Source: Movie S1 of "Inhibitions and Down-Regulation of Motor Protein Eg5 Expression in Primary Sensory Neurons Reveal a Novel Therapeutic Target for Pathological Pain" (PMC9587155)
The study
The authors block the mitotic kinesin Eg5 with the inhibitor monastrol, or knock it down with a virus-delivered shRNA, in rat dorsal root ganglion (DRG) neurons. They test what this does to pain behaviour and to the heat- and capsaicin-sensitive channel VR1 (TRPV1).

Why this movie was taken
It is one of a pair (Movies S1 and S2) of live axons of cultured rat DRG neurons, one with vehicle and one with monastrol. This one is probably vehicle, from the file order, but no label confirms it. The neurons were infected with an AAV9 virus that expresses VR1 fused to mCherry (red) from the hSyn promoter, so red shows the overexpressed VR1. Single panel. The methods give 40 ms exposures every 5 s, 360 images per axon; whether the movie keeps this timing is not stated. In the matching figure anterograde is to the left; the movie itself has no direction label. No clock or scale bar.

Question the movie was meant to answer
Do VR1-mCherry vesicles move along the axons, in which direction and how fast?

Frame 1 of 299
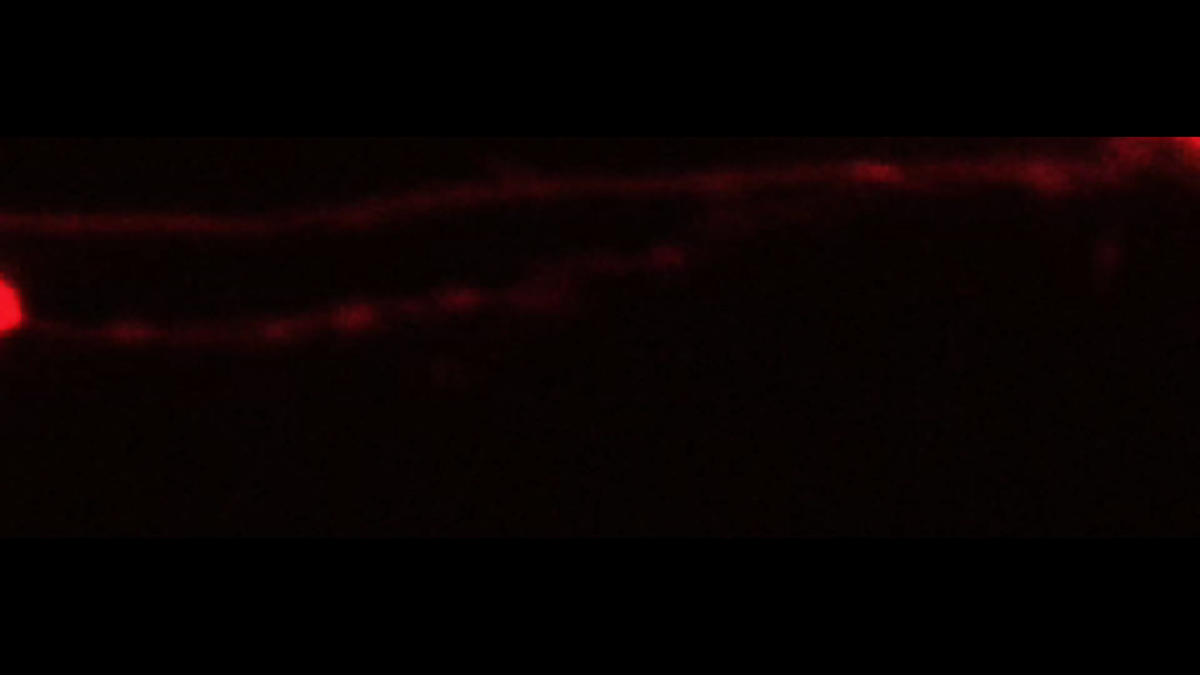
These sensory axons carry the heat- and capsaicin-gated channel VR1 far from where it is made. DRG cell bodies synthesise this membrane protein and load it into vesicles. In axons generally, kinesins haul such cargo outward along microtubules, whose plus ends point away from the soma, and dynein brings cargo back; this delivery helps set how many channels reach the terminal. Eg5, best known for sliding spindle microtubules apart, persists in neurons, where other work suggests it restrains microtubule sliding and so could affect traffic indirectly. The experiment asks whether VR1 transport changes when Eg5 is inhibited; this movie is probably the untreated reference.

At the start, VR1-mCherry is spread unevenly between two neurites that converge at one end. One holds a fairly continuous, faint signal with a few brighter patches, while the other is beaded, with VR1 gathered at intervals in elongated patches. These could be vesicle clusters, varicosities or stalled organelles. A far larger, saturated VR1 store abuts the beaded axon at the edge of the field; it may be a swelling, a packed cargo accumulation or part of a cell, and overexpression could exaggerate it. One frame cannot show which deposits are mobile, or in which direction.

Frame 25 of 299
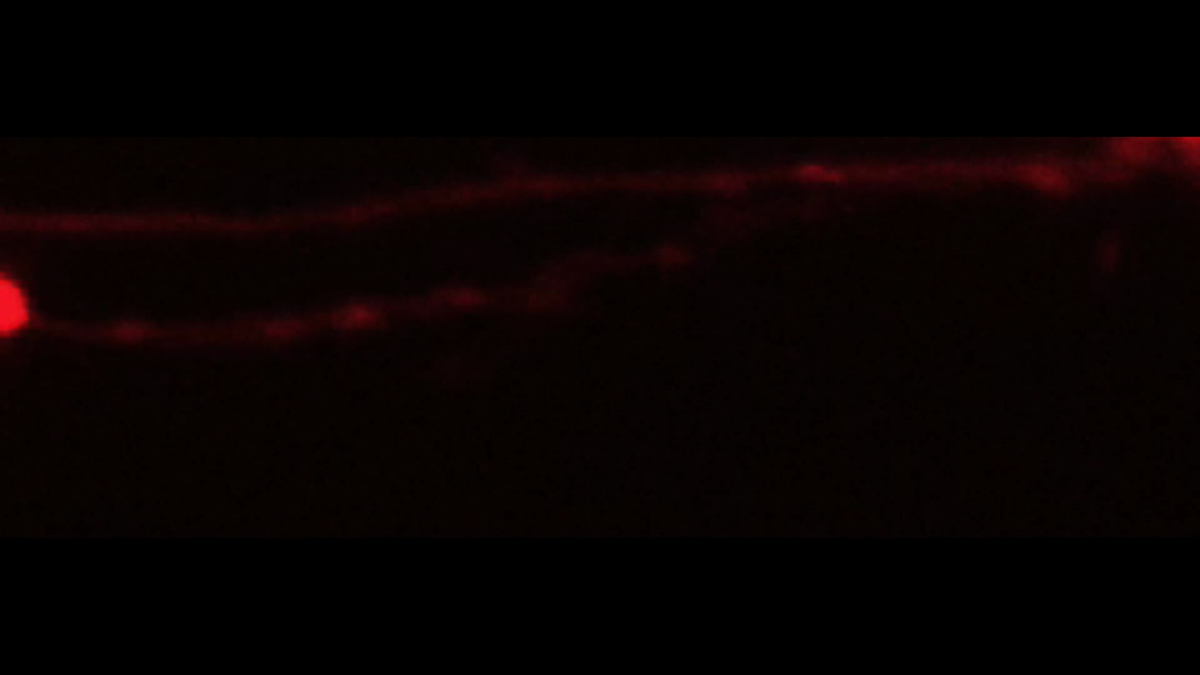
A VR1 carrier is on the move in the smoother axon, while its neighbours stay where they are. The brightest compact cluster shifts between frames 24 and 25 by nearly one and a half of its own lengths away from the convergence. The broad deposit closer to the convergence stays put, and so does the fainter patch farther along, so cargo moved within the axon and the axon itself did not slide. If the matching figure's orientation applies here, this run is anterograde, probably kinesins pulling a large vesicle or vesicle group along microtubules. One vesicle leaving as another arrives remains possible.

The whole picture changes at this one frame and is otherwise unchanged, so the stillness before it is probably a held image and not a transport pause.

The beaded axon's VR1 patches keep their spacing, which favours varicosities or stalled cargo over moving vesicles. The large store extends slightly farther into view, only a little more than the field's small drift, so it gives no clear evidence of transport.

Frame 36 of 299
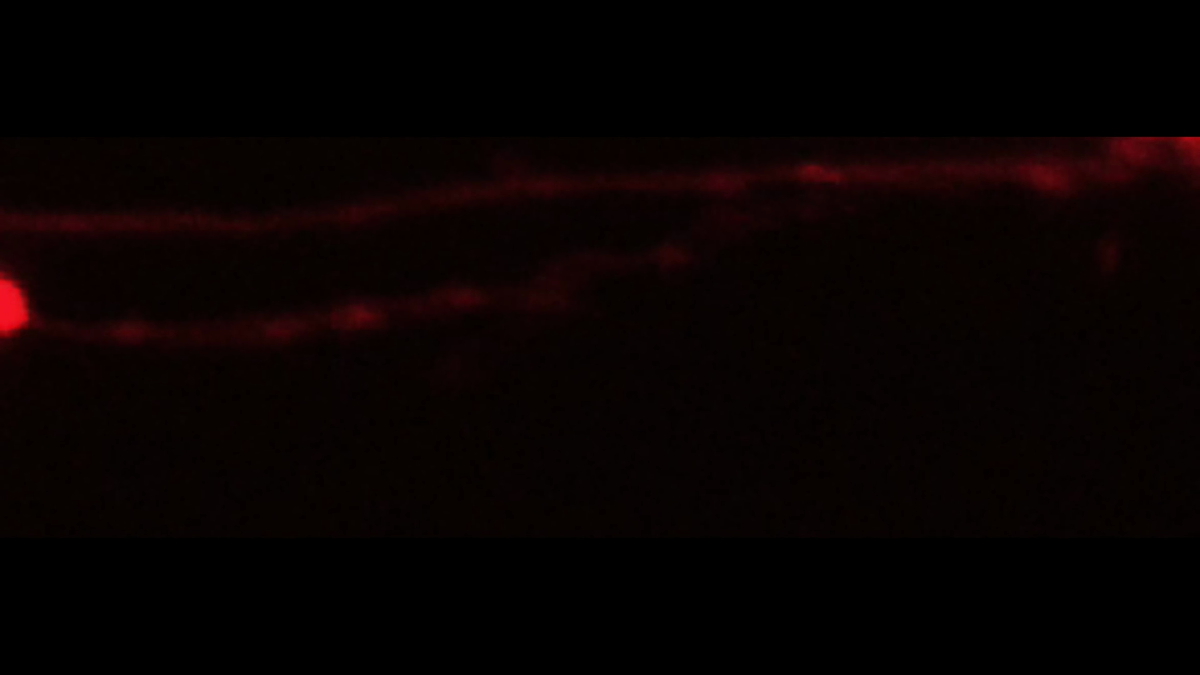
The VR1 cargo shows no change that can be read as transport. The bright cluster in the smoother axon stays at the position it reached at frame 25, its neighbours on both sides and the beaded axon's patches keep their places, and the large store neither sheds nor gains visible material.

Even the fine grain of the empty background repeats across these frames, so they are probably one image held on screen. The stillness therefore cannot show that the cluster has docked, that its motors have let go, or that kinesin and dynein are locked in opposition. It also cannot show whether fainter VR1 vesicles pass during this time. Only the next real image can tell whether the move at frame 25 was a single relocation or part of a sustained run.

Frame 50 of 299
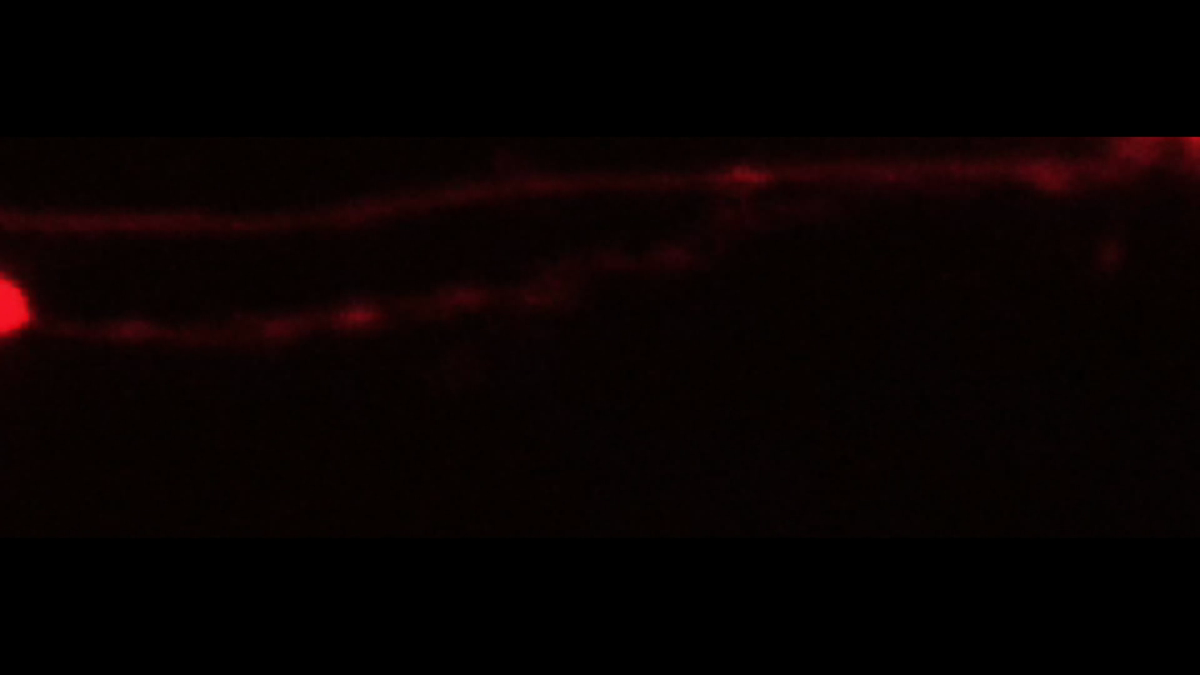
The same bright VR1 cluster has advanced again, so the move at frame 25 was part of a longer run. It holds its place through frame 41, and by frame 50 lies nearly one and a half of its own lengths farther from the convergence, about the same step as before. The broad deposit nearer the convergence holds still, so the axon itself did not slide. Two similar steps the same way suggest steady motor-driven transport, anterograde if the figure's orientation applies, and then consistent with kinesin.

The cluster now overlaps the edge of a fainter patch that had lain ahead of it. That patch sits where a dim strand from the beaded neurite reaches the smoother axon, probably a contact or branch point, and the strand was already there before the cluster arrived. They may only coincide in the image, or the cluster may have met docked VR1.

Most of the beaded axon's patches hold their places. The one nearest the convergence is slightly dimmer and more diffuse, perhaps through cargo dispersal or a focus change.

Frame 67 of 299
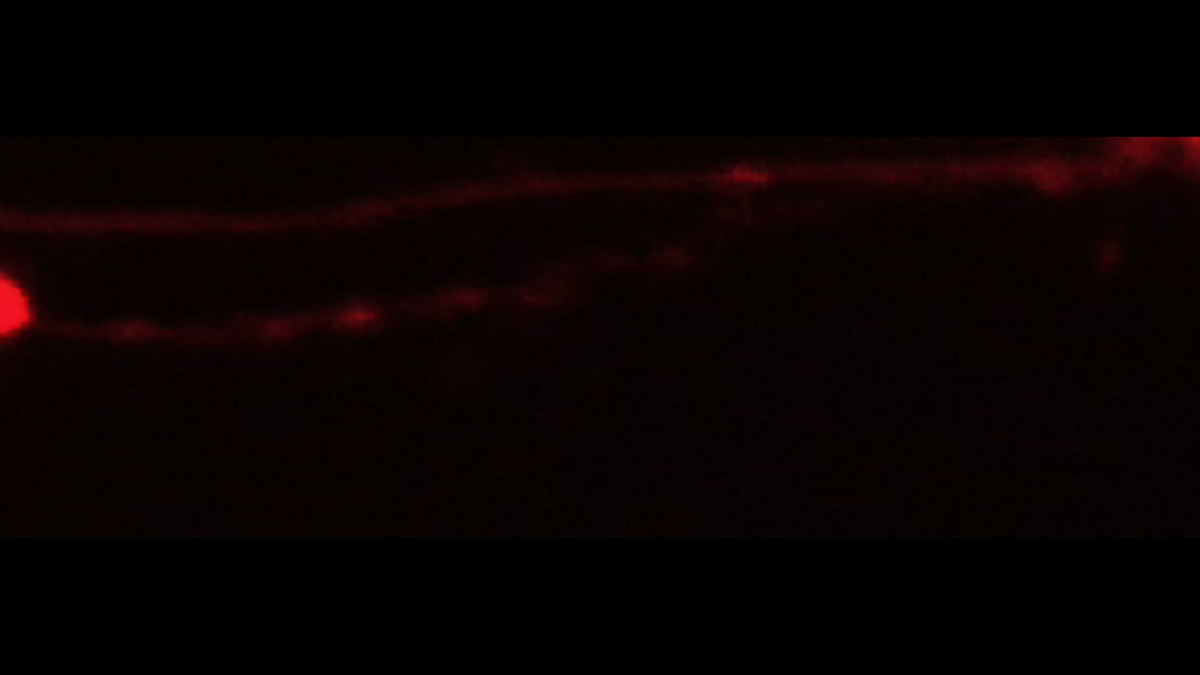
VR1 transport shows no visible progress. The cluster stays where it overlaps the fainter patch at the contact or branch point, the deposit nearer the convergence keeps its place, and the beaded axon's patches hold both spacing and outline, including the dimmer one nearest the convergence.

The background grain repeats here too, so this is probably another held image. It therefore cannot show that the cluster is captured at the contact, although vesicles in other axons often pause at branch points. The next image offers a test: a cluster that stays would favour capture there, while another step of similar size would mean it passes the contact without a long stop. The persistence of the dim patch in the beaded axon is likewise only repetition, so its slight fading still rests on a single image.

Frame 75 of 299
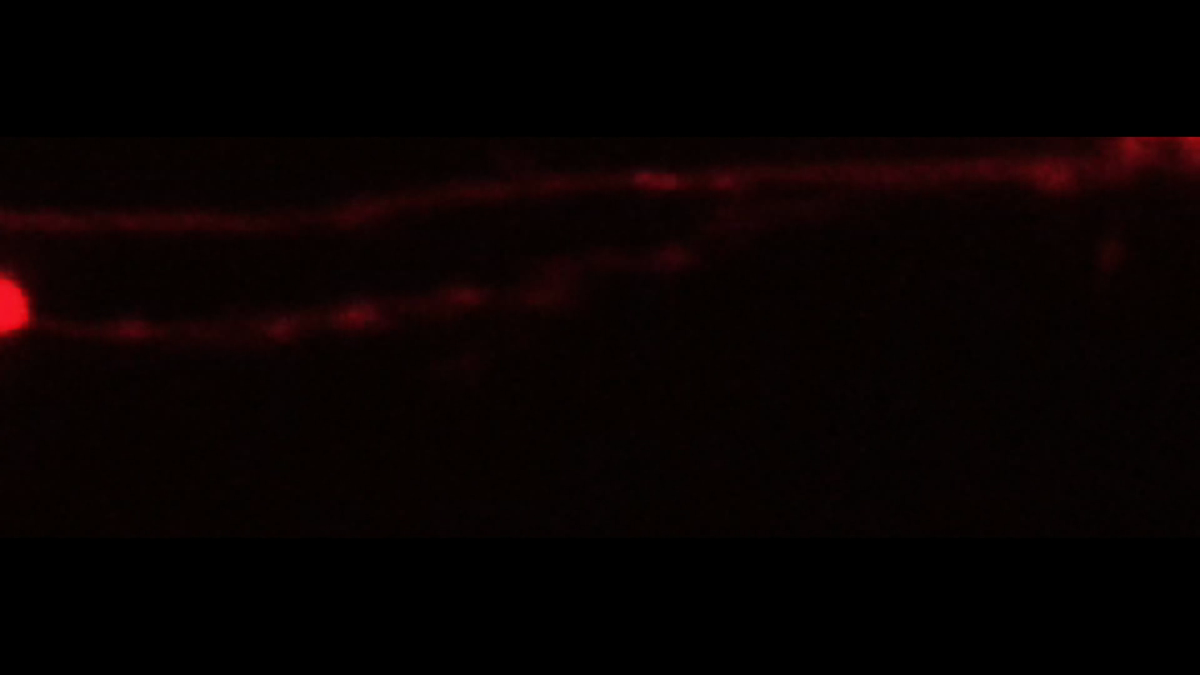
The VR1 cluster has passed the contact or branch point in its longest step so far, about two of its own lengths farther from the convergence. It holds its place through frame 73, and by frame 75 lies well beyond the strand. The deposit nearer the convergence hasn't moved, so the axon did not slide. This third consecutive step the same way argues against lasting capture at the contact and fits sustained motor-driven transport, by kinesin if the run is anterograde.

A smaller, dimmer patch remains at the contact. A faint patch already occupied that site before the cluster arrived, so it is probably the same retained VR1 uncovered again, and not cargo shed by the cluster, though it looks crisper than before. The strand does not follow the cluster, which rules against a sliding contact as the cause of the move.

The cluster looks elongated and two-part, as one long organelle or linked vesicles might. The beaded axon's patches keep their spacing; several look crisper together, more likely a focus change than new cargo.

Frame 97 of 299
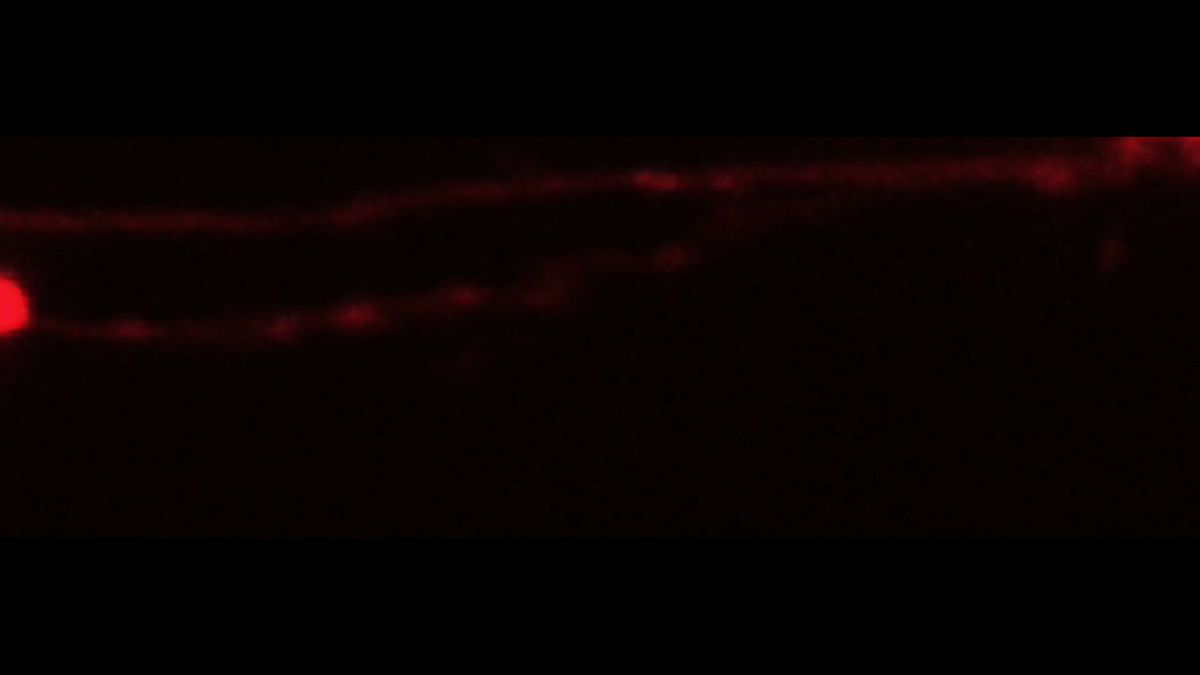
The VR1 cargo makes no visible progress from frame 75 to 97. The elongated cluster in the smoother axon, the smaller patch at the contact point, the deposit nearer the convergence, the beaded axon's patches and the large store all keep their places and outlines.

The background grain repeats as well, so this is probably one held image and the stillness says nothing about dwell time, motor detachment or tethering. What the earlier images do show is that VR1 occupied the contact-point site before the cluster reached it and still occupies it after the cluster has left. That supports a small retained pool there, perhaps docked vesicles or VR1 in the membrane at the contact, separate from the mobile cargo.

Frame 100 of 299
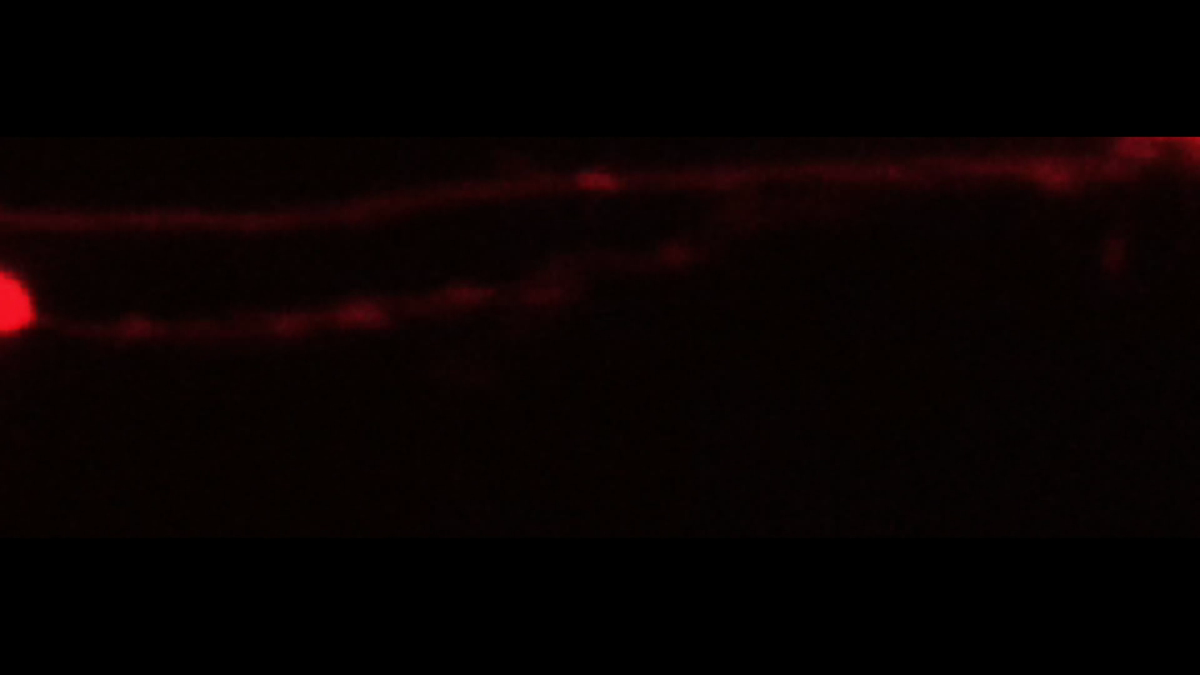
The bright VR1 cluster in the smoother axon has advanced again. By frame 100 it lies about one and a third of its own lengths farther from the convergence, still compact and elongated. The deposit nearest the convergence and the beaded axon's patches keep their places apart from slight field drift, so the cluster moved within its axon. Its fourth shift the same way, anterograde if the figure's orientation applies, then fits kinesin-driven transport of one large carrier or vesicle group.

The small patch at the contact point is dimmer but has not moved, so it did not follow the cluster. Its fading could mean that some VR1 left or simply lies out of focus. A tiny spot nearer the convergence, where the cluster began and a broader faint patch already lay, could be another vesicle or retained VR1.

The images again change all at once after about 25 held frames. With only these sparse samples, the cluster may have been moving steadily between them.

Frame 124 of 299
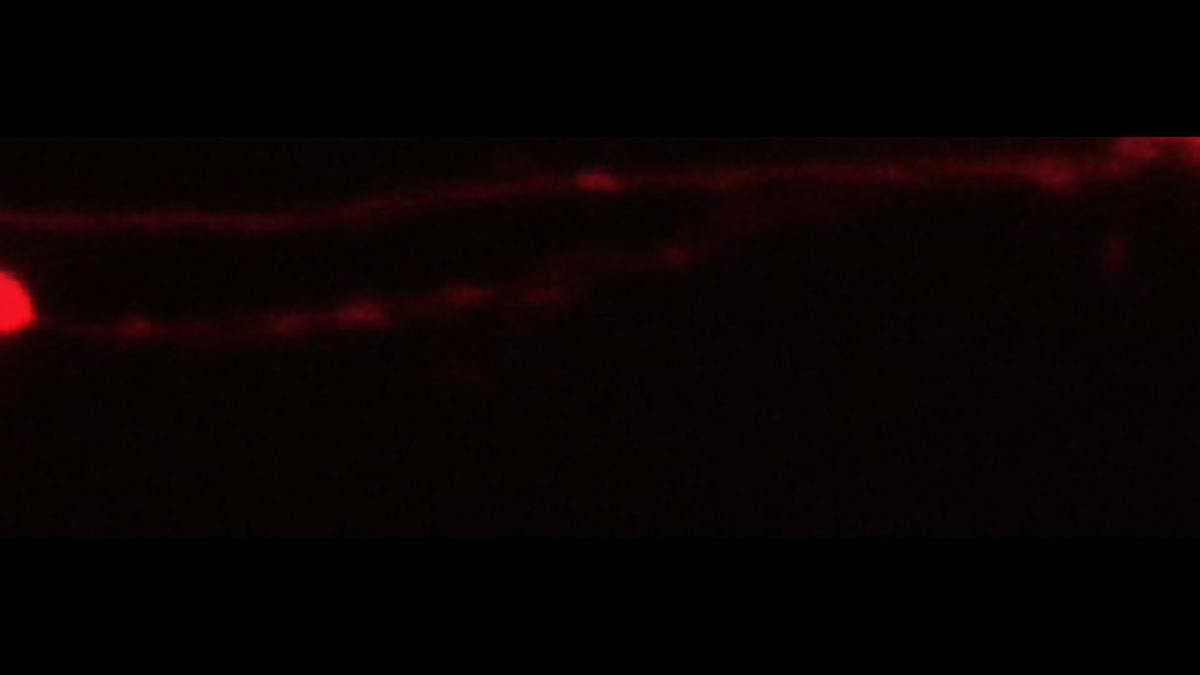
The VR1 cargo shows no change that can be read as transport. The bright cluster in the smoother axon, the deposit nearest the convergence, the beaded axon's patches and the large store all keep their positions and shapes, and the slight differences in faint signal are no larger than flicker.

Because even the dim background pattern barely changes, this is probably one more held image, and not a real pause in which motors have let go or are locked in opposition. The stillness therefore says nothing about how long the cluster dwells.

If each hold is a single 5 s acquisition, the cluster's shifts of about one and a third to two of its own lengths per image would mean fairly continuous movement, as expected of motor-driven cargo. Without a scale bar or confirmed timing, its speed cannot be given. The beaded patches' fixed spacing across the earlier image changes remains the better evidence for varicosities or docked cargo.

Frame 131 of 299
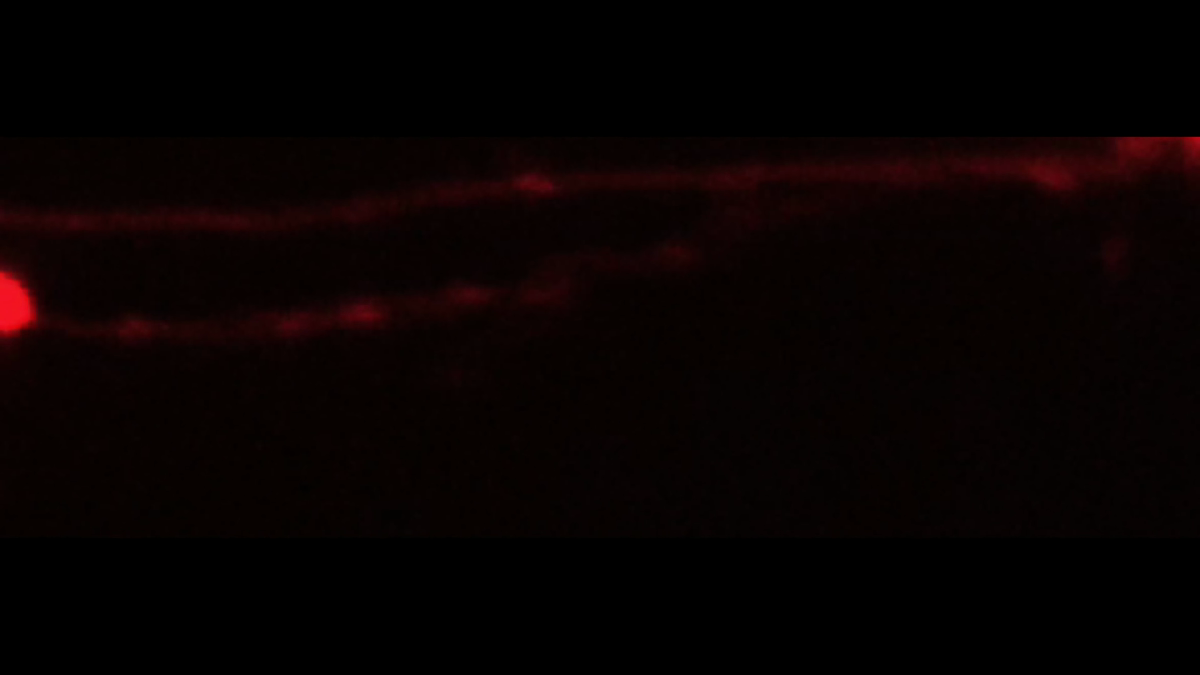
The VR1 cluster in the smoother axon has moved outward again, leaving no visible cargo behind. Between frames 124 and 125 it shifts nearly one and a half times its own length farther from the convergence, then stays there through frame 131. The deposit nearest the convergence and the beaded axon's patches don't shift with it, so cargo moved along the axon and the axon itself did not slide.

This is probably the same cluster's fifth consecutive advance without a visible reversal, so one motor type dominates on this carrier: kinesin if the run is anterograde, as the figure's orientation would make it. Its compact shape suggests one large organelle or a tightly grouped set of vesicles travelling together. The jump comes at the next expected image change, supporting the view that the stillness between jumps is playback. The nearby deposit's fixed position across several image changes is more likely real retention, so mobile and held VR1 pools probably coexist in one axon.

